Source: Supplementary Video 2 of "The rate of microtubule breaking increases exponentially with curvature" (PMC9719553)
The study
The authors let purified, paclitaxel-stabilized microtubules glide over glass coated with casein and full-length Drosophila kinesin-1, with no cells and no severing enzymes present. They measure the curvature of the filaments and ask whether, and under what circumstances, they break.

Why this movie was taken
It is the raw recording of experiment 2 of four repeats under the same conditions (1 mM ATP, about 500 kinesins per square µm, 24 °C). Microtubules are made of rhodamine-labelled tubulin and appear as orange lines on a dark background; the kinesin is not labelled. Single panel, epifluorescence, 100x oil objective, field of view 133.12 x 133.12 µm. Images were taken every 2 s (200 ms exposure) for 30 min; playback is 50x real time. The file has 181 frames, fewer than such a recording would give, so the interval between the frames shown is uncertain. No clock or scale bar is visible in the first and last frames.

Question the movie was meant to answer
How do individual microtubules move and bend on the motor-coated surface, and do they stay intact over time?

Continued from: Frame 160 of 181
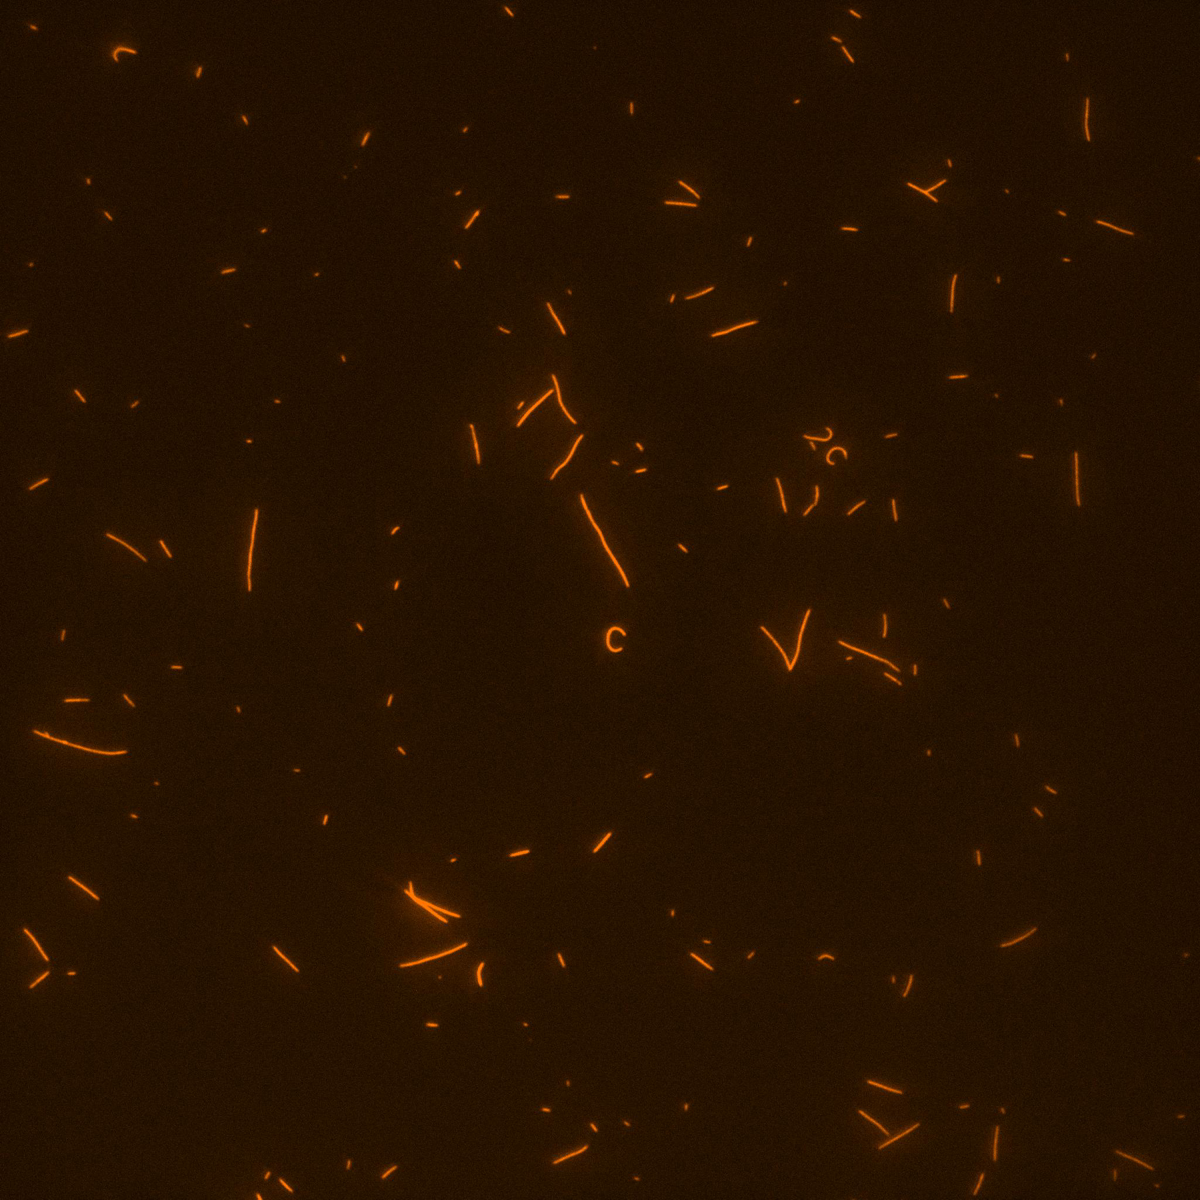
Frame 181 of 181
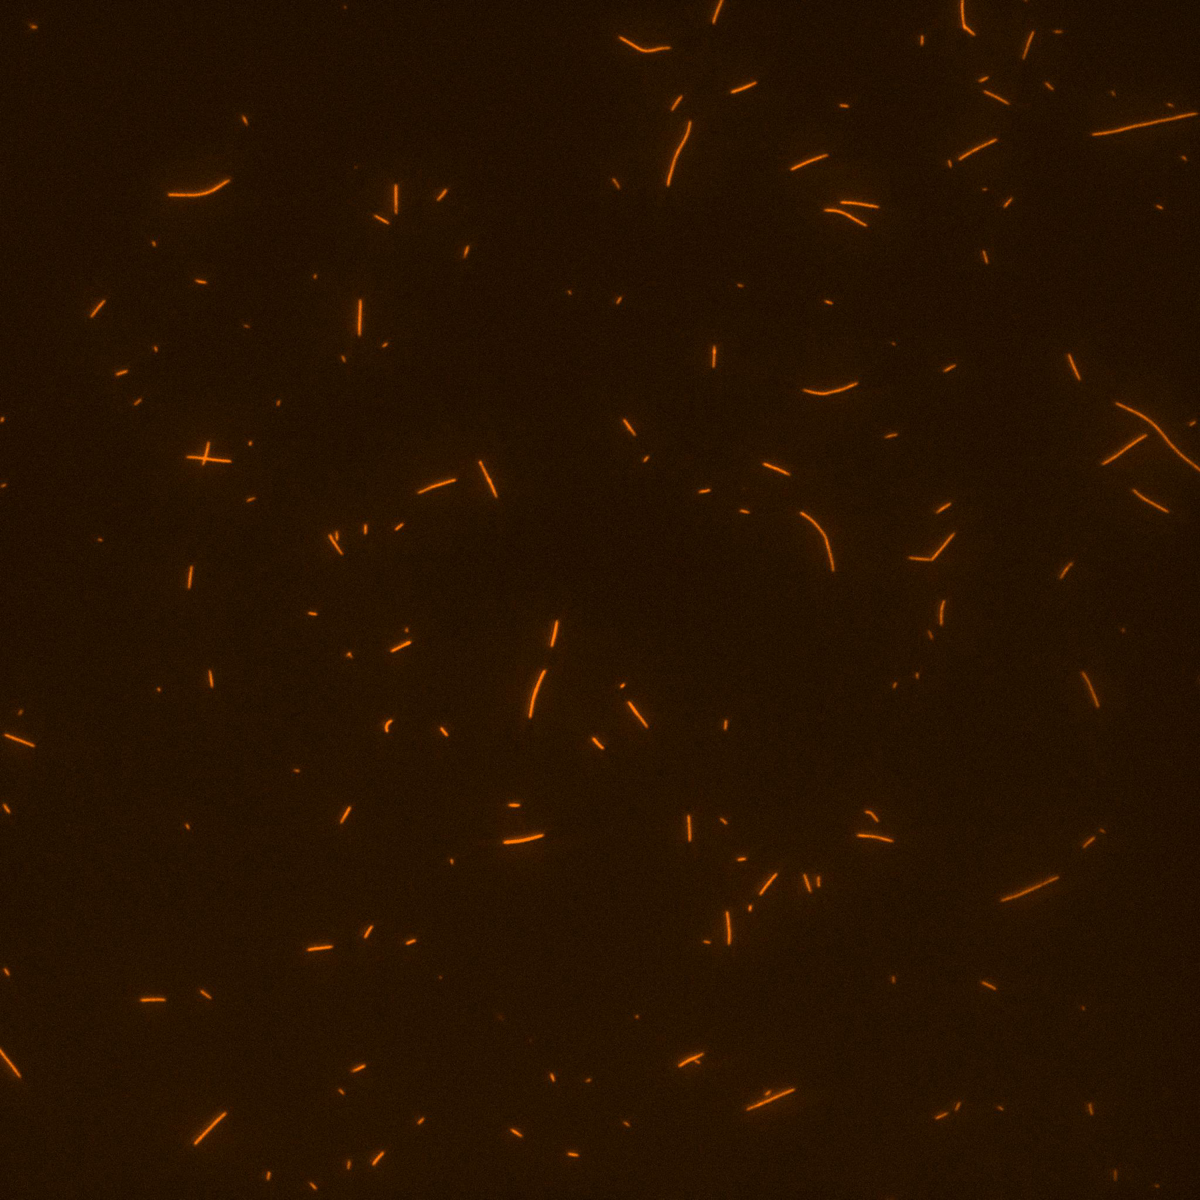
The kinesins kept driving the central microtubule around its own coil until frame 171, about 22 frames in all, drifting only about 3 µm since the last note. In the next frame it had opened into a nearly straight filament of about 5.4 µm just beside the coil site, matching its length before coiling. So it unwound whole, which favours a motor-held curve over a permanently bent lattice. One frame later its front hooked again, then relaxed. A second ring, upper right, held its place for nine frames (169–177) before opening into a hook, so tight circling is not confined to one site.

At the end, filaments of at least 12 µm still glide near the right edge among many short ones. About 46 pieces are now stuck, roughly three times the early number. The collinear 3 and 5 µm pair near the centre could be tandem filaments or fragments.

Overall, many microtubules survived bends near 1 µm radius, but the population did not stay intact. Filaments of at least 9 µm average about 3 per frame in this interval, against 13 at the start, while pieces under 2 µm have risen from about 55 to nearly 100 and the total number from about 116 to 154. Many short pieces and few long ones are what fragmentation should produce. Stuck pieces account for much of the rise in number, and total length also fell, so wear, detachment or landing from solution probably contribute too.

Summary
Glass-anchored kinesin-1 motors step toward microtubule plus ends and push each filament minus end first. If 181 frames span 30 min, frames are about 10 s apart and gliding runs near 0.9 µm/s. Many motors hold each filament, so the free tip probably sets the path and the body follows.

Early on, crossing filaments separated whole (frames 17–20, about 3 min). At frame 21 a 13 µm filament became two collinear pieces at a spot already slightly dim, and these then steered independently. At frames 23–24 (about 4 min) a 10 µm filament hooked at about 1 µm radius, reversed and straightened at unchanged length. Two filaments of about 10 µm crumpled and reopened (frames 41–43), and a 6 µm one looped repeatedly and left whole (73–81). At frames 96–99 (about 16 min) a coiled 11 µm filament probably shed a 1.1 µm piece and left at about 9.2 µm. One coil circled from frame 150 to 171 (about 25–28 min) and unwound whole. A 22 µm filament crossed intact around frame 142.

Meanwhile the population shortened. Comparing frames 1–17 with 160–181, filaments over 9 µm fell from about 13 to 3 per frame, mean length from 3.6 to 2.3 µm, while pieces under 2 µm rose from about 57 to 98 and all objects from 116 to 154.

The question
Motors drive microtubules along their own axes, with shallow arcs, S-shapes, hooks and loops (frames 3, 23–27, 41–43, 96, 160). Most tightly bent filaments that can be followed survive, best shown in frames 23–27, 73–81 and 149–172.

They do not all stay intact. More, shorter pieces and fewer long ones are what breakage predicts, and two other repeats show the same: mean length falls from about 2.6 to 1.6 and from 3.1 to 1.4 µm while object counts rise. Breakage is commonly reported in gliding assays, as is slow wear from filament ends (PMC5175155). Wear, detachment or landing of short pieces may contribute here, because total length also falls and stuck pieces, up from about 15 to 46, make much of the rise in number. Individual breaks are less certain. The frame 97 piece links loss to a tight coil, though landing from solution is not excluded. The frame 21 separation followed only a gentle bend and could be two same-polarity filaments in tandem. So breakage is likely, but how strongly it depends on curvature needs many followed filaments.

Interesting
1. Tight coils last, in two ways. The spiral at frames 40–42 kept its shape and place, probably stalled, whereas the coil of frames 150–171 seemed to circle. The latter was straight before and nearly straight after, so motors probably held the curve, although it hooked again at once. Releasing motor grip, by ATP removal with detergent or weak-binding nucleotide, would show whether coils spring straight.

2. One arc turned repeatedly in the same sense, clockwise by about 60° per frame through roughly one and a half turns in frames 18–27. This could mean an intrinsically curved lattice; chance steering remains possible. Confidence is moderate. Tracking turning handedness over many filaments, and comparing microtubules of different protofilament number, would test it.

3. The 22 µm filament exceeds anything seen at the start, when the longest was about 15 µm. End-to-end annealing could offset breakage and mask part of it in length data. Confidence is low, since it entered from outside the field. Mixing microtubules labelled with two fluorophores would reveal joined segments, and assays with illumination reduced would separate light damage from motor-driven breakage.

